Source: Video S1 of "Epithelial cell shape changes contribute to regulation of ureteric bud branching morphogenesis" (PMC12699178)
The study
The authors examine epithelial cell shape, adhesion and the cytoskeleton in the ureteric bud (UB), the branching epithelial tube of the embryonic kidney. They compare normal epithelium with epithelium lacking MAPK/ERK activity, obtained either by deleting Mek1/2 or by using the MEK inhibitor U0126.

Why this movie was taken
It is part of the tests of the actin cytoskeleton. Primary UB epithelial cells from mouse embryonic kidneys carry the LifeAct-GFP reporter, which labels F-actin (shown in greyscale, brighter meaning more labelled actin). UBs were isolated and cultured on a fibronectin-coated surface, where cells spread out from the explant (the authors call this delamination). The view is the leading edge of the cell mass; black is cell-free space. Left panel: DMSO, the solvent control. Right panel: U0126. The printed clock runs from 0 to 80 min in the usable frames. The exact U0126 dose for this movie, the frame interval and the scale are not given.

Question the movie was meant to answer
How does F-actin behave over time at the leading edge of UB cells, with and without MEK inhibition?

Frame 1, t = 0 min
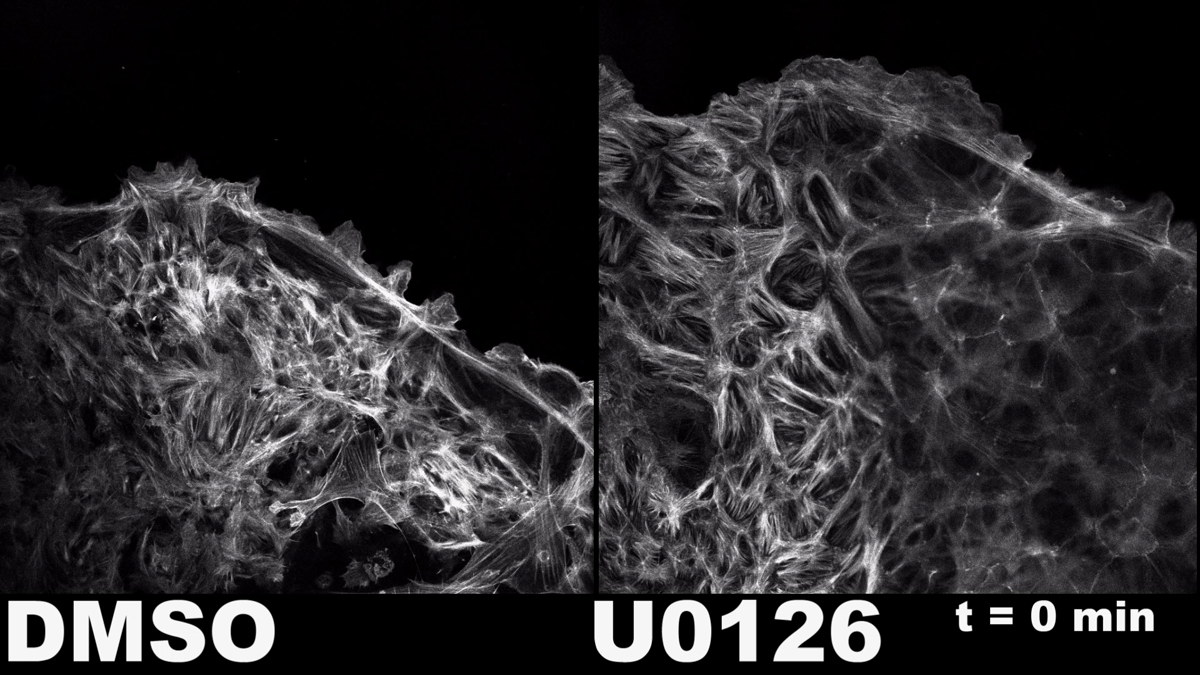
Ureteric bud cells normally form a branching tube, held together by E-cadherin junctions tied to actin. On fibronectin they also grip the substrate through integrins, so each cell divides its actin between protrusions that push forward, stress fibres that pull on the matrix, and junctional belts that hold neighbours together. In the kidney, RET and FGF receptors signal through MEK to ERK, and earlier work links MEK loss to poor branching and altered adhesion. Blocking MEK with U0126 tests whether this pathway sets that balance.

In DMSO, the margin already combines pulling and pushing: a thick F-actin cable runs along the front cells, probably contractile and spanning several of them, while small, thin lamellipodia project beyond it. Behind it, dense stress fibres suggest strong matrix adhesion, and a cell beside a gap in the sheet has the concave, actin-lined edges expected under tension.

The U0126 sheet also has a marginal cable, lamellipodia and many stress fibres, so MEK inhibition has not abolished these structures. However, one region consists of closely packed cells with fine actin outlines and few stress fibres, suggesting a more cohesive epithelium, although a higher focal plane or thicker tissue could also explain this. A single frame cannot show dynamics.

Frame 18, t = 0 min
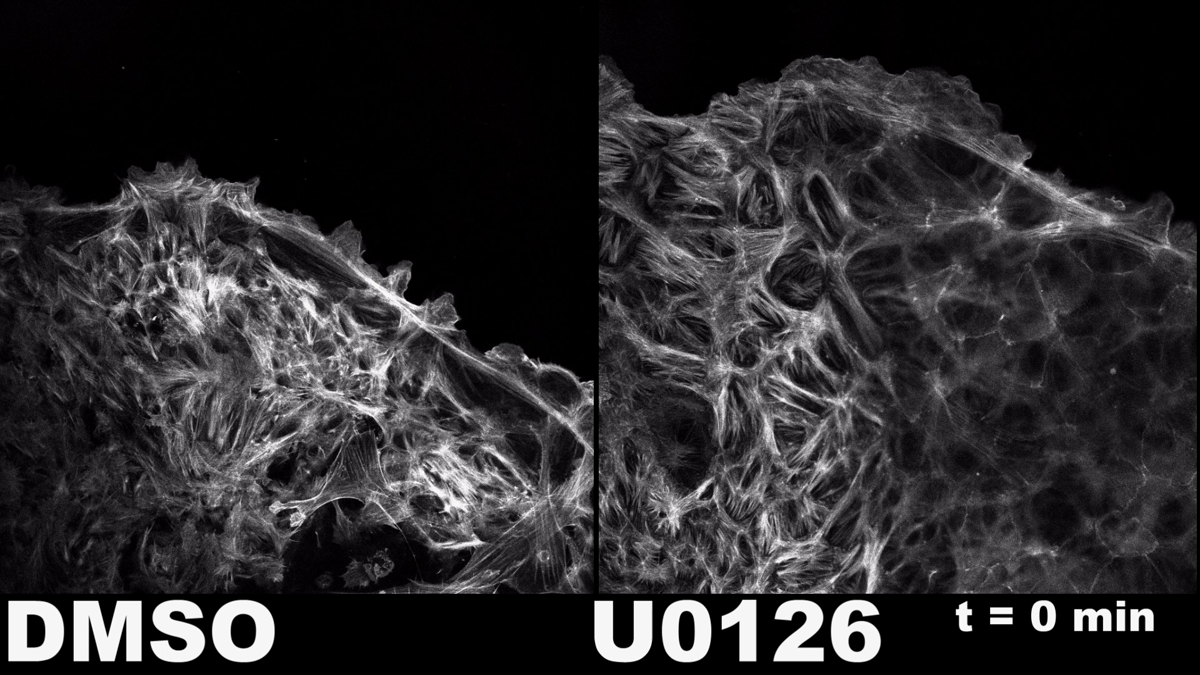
The cells show no change in either condition, and none could be expected: the clock still reads 0 min, so this is the same moment held on screen. The unchanged lamellipodia, marginal cables and stress fibres therefore say nothing about how stable the actin is, or whether MEK inhibition slows its turnover.

The closely packed U0126 cells do allow a more careful reading of the starting state. They have thin, sometimes wavy F-actin lines along their borders, probably junctional actin, but some also carry faint, straight bundles that fan out from bright foci. These cells have therefore not wholly traded stress fibres for junctional belts. Seeing both kinds of actin together fits a cohesive sheet that still pulls on its matrix or neighbours, but it also fits an optical section that catches basal and junctional actin at once, so it does not yet show an effect of U0126.

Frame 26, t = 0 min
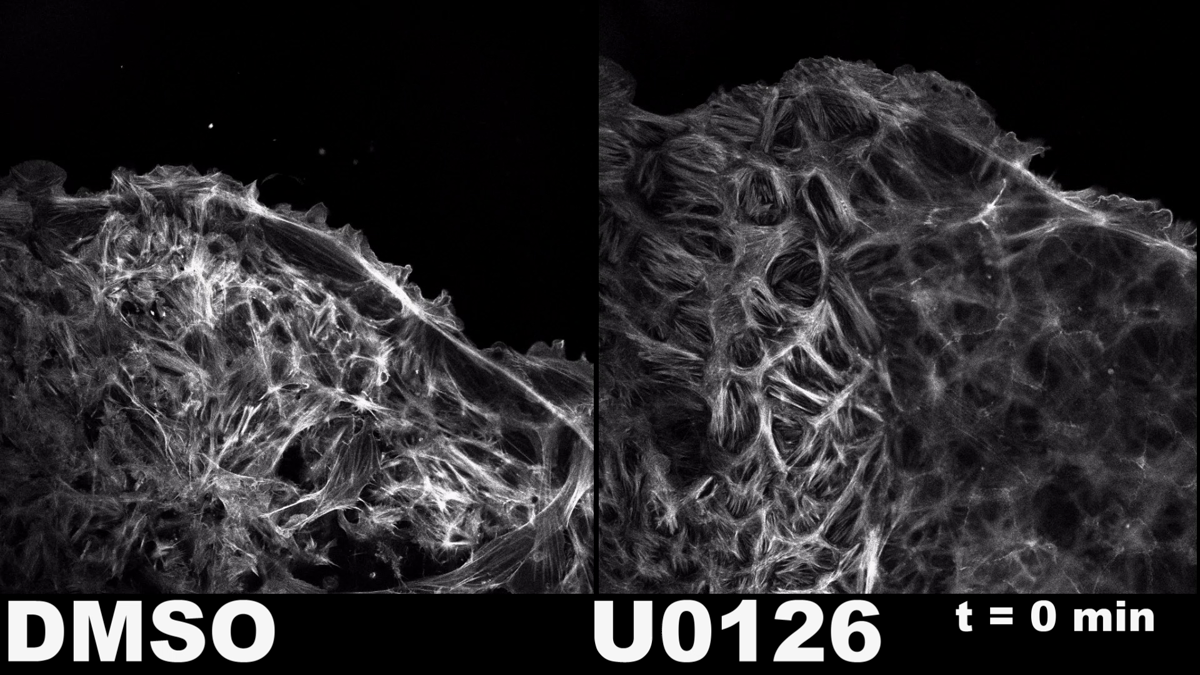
The DMSO cells rebuild their actin while the marginal cable stays in place, so the front's long-range tension outlasts the structures around it. Tall, pointed lamellipodia have given way to lower ones, while broad ones have spread at both ends of the visible margin. The sheet gains ground there and the edge between holds its place, so protrusion pays off locally. Behind the cable, a fan of parallel stress fibres has been replaced by differently arranged bundles, and the concave cell beside the gap has narrowed as its broad arc disappeared, suggesting that it shifted its attachments.

In U0126, protrusions also change shape with no net advance, and a junction-like focus just behind the cable becomes a brighter, branched bundle, so MEK inhibition does not freeze actin. Its stress-fibre patches, however, can nearly all be found again in their old places, whereas only about a third of comparable patches in DMSO remain recognisable. This may reflect slower turnover of bundles and adhesions, or simply cells that move less. The clock still reads 0 min despite these changes, so rates cannot yet be given.

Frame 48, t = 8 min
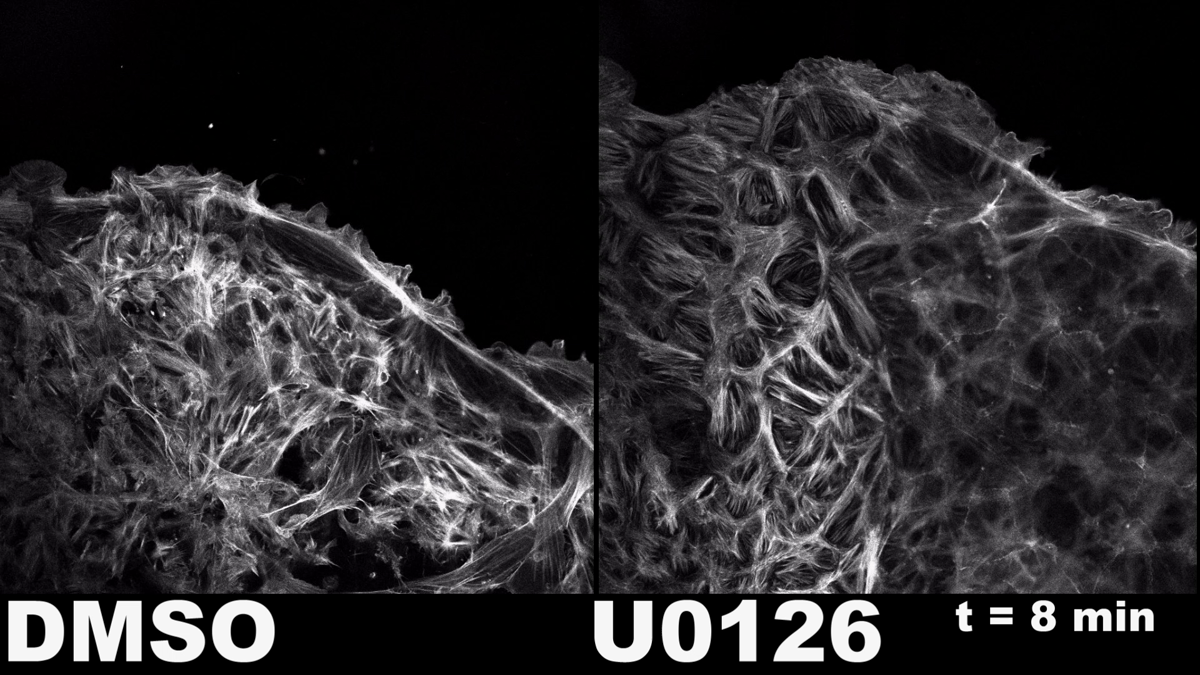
The actin in both conditions is unchanged: the same lamellipodia, marginal cables, stress fibres and fine border actin are present although the clock has moved from 0 to 8 min. Eight minutes without any movement of a lamellipodium is implausible in living cells that had just reshaped theirs, so this is almost certainly one held image whose time label has caught up, not a pause or stabilised actin.

This suggests a timing for the remodelling I described at 0 min: it probably belongs to the 0 to 8 min step. If so, the DMSO cells replaced lamellipodia and rearranged stress fibres within about 8 min while keeping their marginal cable. That is plausible, since in other migrating cells lamellipodial actin turns over within seconds to minutes and bundles held by adhesions typically last longer. Both panels changed at essentially the same moment, so the U0126 sheet can be compared over the same step: its stress-fibre patches held while most of those in DMSO were rebuilt. That persistence describes bundle patterns, not exchange of actin subunits, so slower turnover remains a guess.

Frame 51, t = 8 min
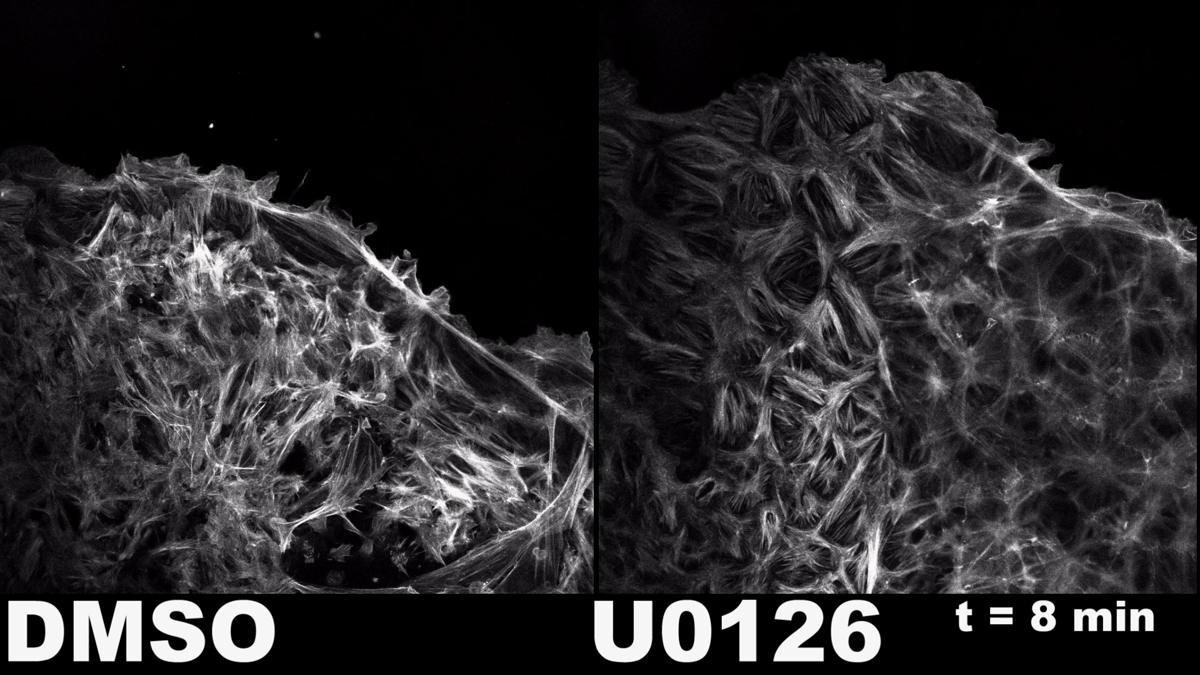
The DMSO cells keep pulling and pushing at once, and their sheet moves outward along most of the margin. At one end a broad lamellipodial sheet has spread into free space, while the marginal cable persists but looks thinner along part of its length. Just behind the cable, a wide actin web has narrowed into a taut strand joining it to a large arc of fibres, probably as myosin draws filaments together. Deeper in the sheet a gap has enlarged, as if cells there were pulled apart or let go.

The U0126 cells reshape their lamellipodia without net advance, and the branched bundle near the cable has become a small, curled cluster. The thick actin bands between many cells have faded, leaving separate stress fibres, but that whole side of the sheet dims by up to almost half while the packed side brightens. A tilt or shift of the focal plane would give such a graded change, so band loss cannot be read as disassembly. The stress-fibre patches themselves mostly stay put, which still fits longer-lived bundles. The packed cells' sharper borders and star-like foci may come from the same focal change. The clock again lags behind the change, so I cannot give rates.

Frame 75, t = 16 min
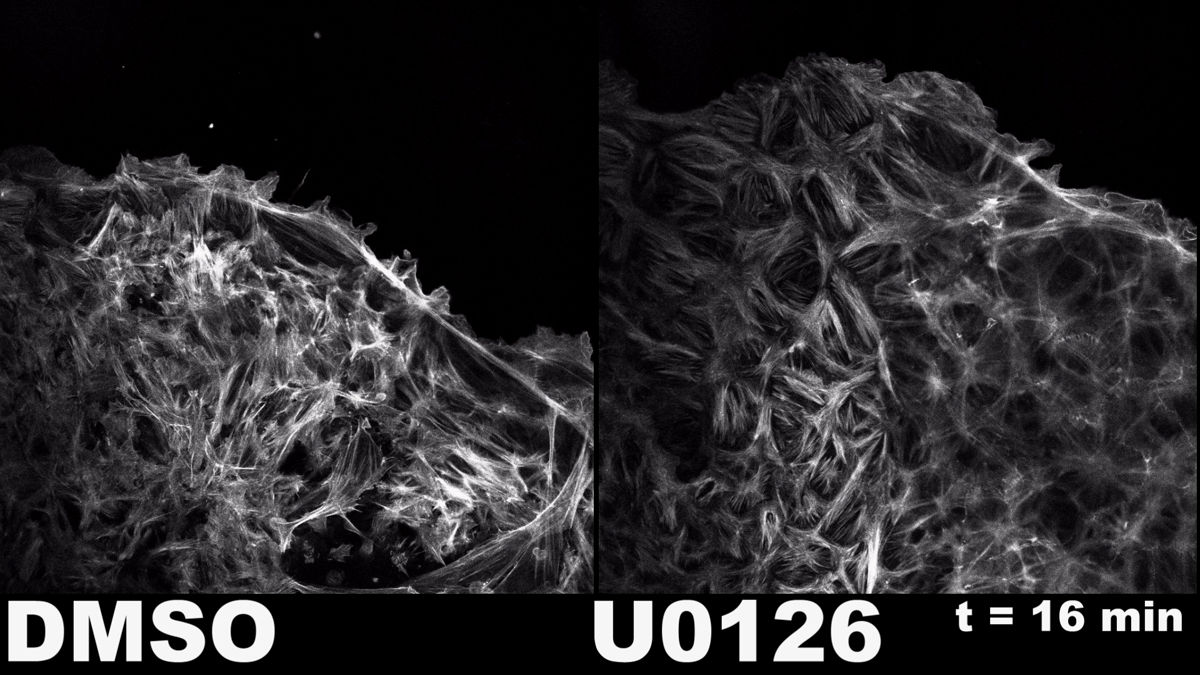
The cells show no real change in either condition: the lamellipodia, marginal cables, stress fibres and border actin are all the same although the clock has moved from 8 to 16 min. As before, the label has probably caught up with a held image, so this is not a pause in actin turnover. The remodelling I described under 8 min, including the spreading DMSO lamellipodium and the enlarged gap, therefore probably belongs to the 8 to 16 min step.

If images are about 8 min apart, they can show stress fibres and cables being rearranged, but lamellipodia could extend and retract unseen between them.

The held image does show more of the closely packed U0126 cells: one border carries a row of short, regularly spaced actin segments, and a tiny actin ring sits nearby. These may be bundles meeting a junction end-on and a small contact between cells, but without a junction marker they do not show stronger adhesion.

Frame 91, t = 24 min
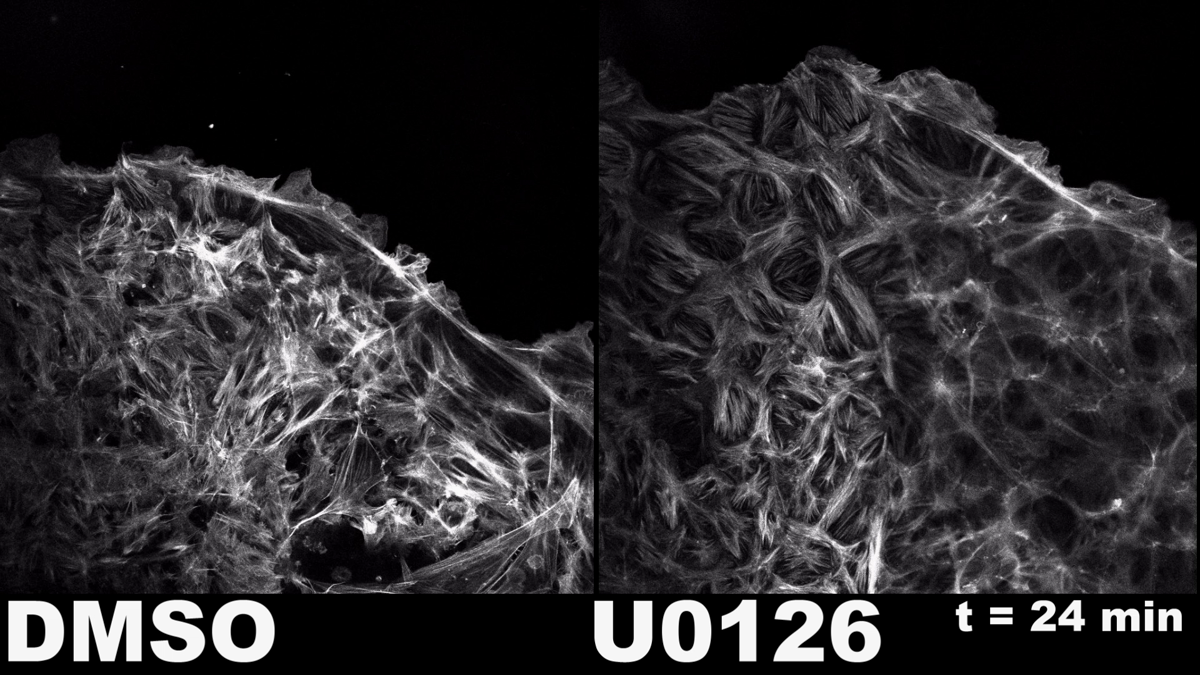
The DMSO cells keep their marginal cable while rebuilding the actin on both sides of it, so tension along the front again outlasts individual protrusions. Pointed lamellipodia have become broader, flatter sheets, with one folded as if ruffling, probably through new Arp2/3-driven branching. The front gains a little ground along nearly its whole length and loses almost none. Behind the cable, loose fibres have gathered into compact foci and taut strands. A fan-shaped cell beside the gap now gathers its stress fibres to a sharp apex, as expected if myosin pulls against a strong attachment, and small actin rings line the gap.

In U0126, the forked cable has become one straighter, brighter line with broad lamellipodia ahead of it, so contractile actin still assembles there. Many stress-fibre patches persist, whereas the packed cells show clearer polygonal outlines and darker interiors. This could be stronger junctional actin or a shift in focus. Their row of short segments has become an irregular, beaded line, while the tiny ring is fainter but still in place, so that ring outlasts one image step.

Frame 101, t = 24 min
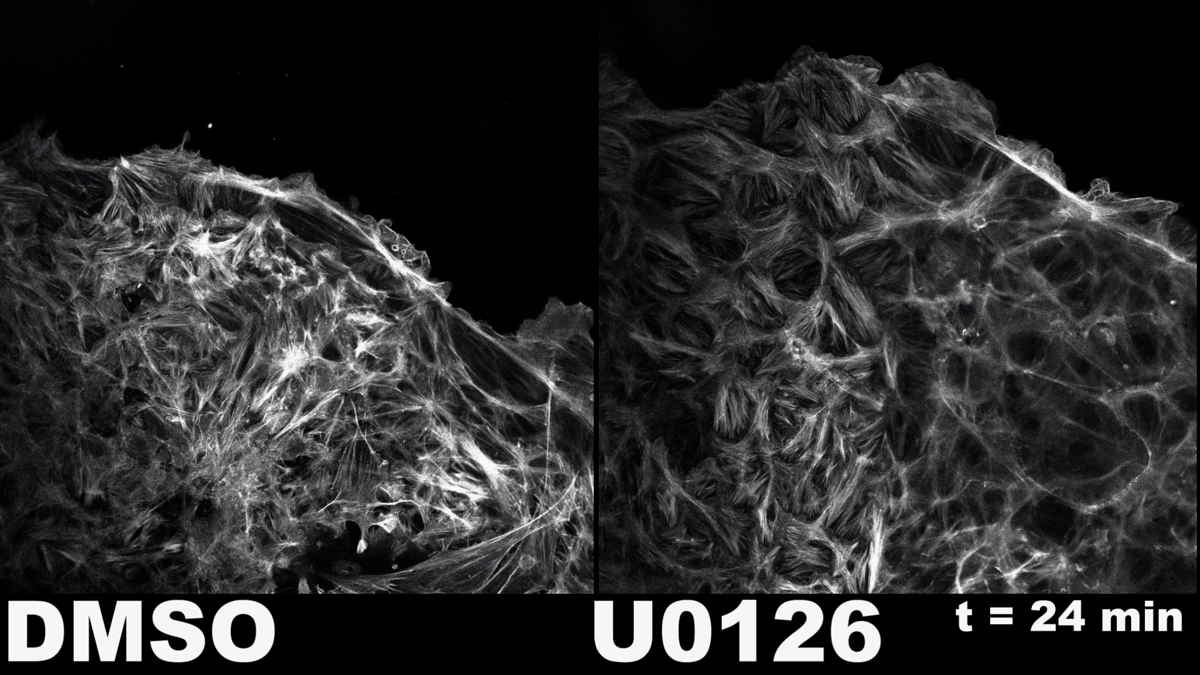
The DMSO cells are partly closing the gap in their sheet. Cells along its upper side have spread into it with ragged, actin-rich fringes, and the arc that bordered it has given way to thin strands. The fan-shaped cell's apex is no longer a bright point but is drawn out into a thin, bent strand that still runs toward its neighbours, so its anchorage has probably slackened without being lost; the ring beside the gap is gone. At the front, one end sends out a broad lamellipodium while protrusions elsewhere flatten or turn spiky. Tiny actin rings in one lamellipodium may be ruffles closing into macropinosomes. The marginal cable persists.

In U0126, the cable also stays, with curled ruffles ahead of it, and many stress-fibre patches remain. In the packed region the star-like focus has dispersed, and a long, thin, curved actin border now encloses a wide area with few fibres. This could be junctional actin drawn into line by tension, or a focal shift. The clock still reads 24 min, so this change cannot be timed.

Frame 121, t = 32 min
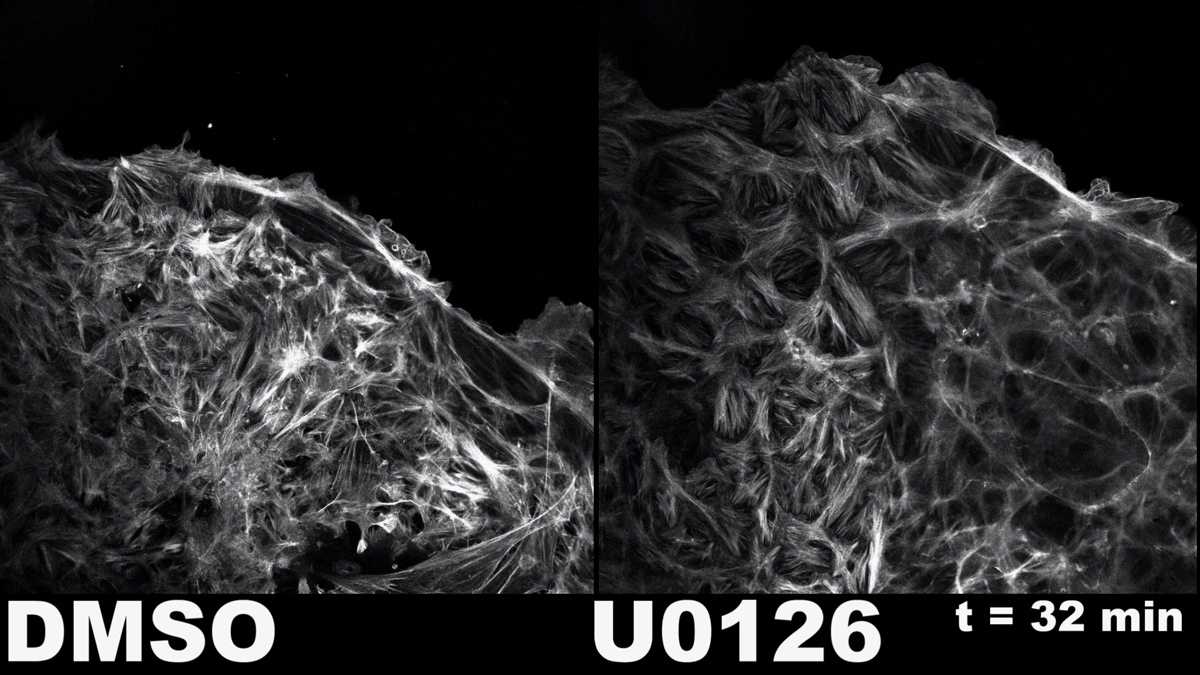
The cells show no change in either condition: every lamellipodium, cable, stress fibre and border is the same although the clock has moved from 24 to 32 min. As at earlier label changes, this is probably a held image and not stabilised actin, so the partial gap closure in DMSO and the new curved border in U0126, which I could not time, probably belong to the 24 to 32 min step.

The held image does show how the U0126 sheet is divided. Some cells carry short, parallel stress fibres whose direction differs from patch to patch, suggesting that each cell pulls on the matrix along its own axis. Beside them, packed cells have thin, straight actin lines that seem to run past several cells, perhaps carrying tension through junctions. Both kinds of cell received the same drug, so MEK inhibition alone cannot explain the difference; local crowding, thickness or focal plane may contribute.

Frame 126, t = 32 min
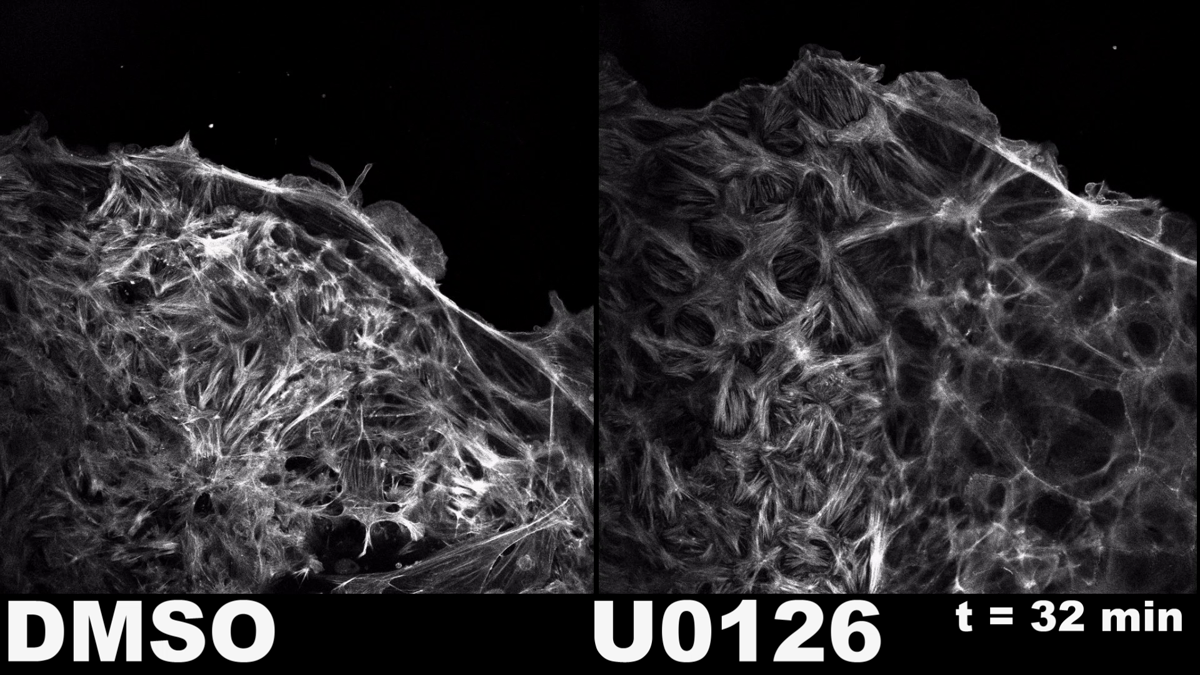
The DMSO cells keep their marginal cable while protrusion in front of it switches form. The ruffled lamellipodium with actin rings has been replaced by a large, smooth, rounded one, probably a flat sheet driven by Arp2/3 branching, and thin spikes project nearby. The cable now runs more continuously along the front. Behind it, a bright star-like focus has dispersed and coarse, parallel stress fibres occupy that region, suggesting a shift in where cells pull. The fan-shaped cell's bent apical strand has straightened and its fibres taper to it, so pull on that attachment has probably been renewed. Its edge along the gap is drawn into concave, actin-lined arcs, and small new openings beside it suggest that gap closure has stalled.

In U0126, the cable and most stress-fibre patches remain. The curved border has lost its hooked end, and more polygonal outlines appear among the packed cells, through junctional rearrangement or a focal shift. Given the clock's lag, this step probably belongs to 32 to 40 min.

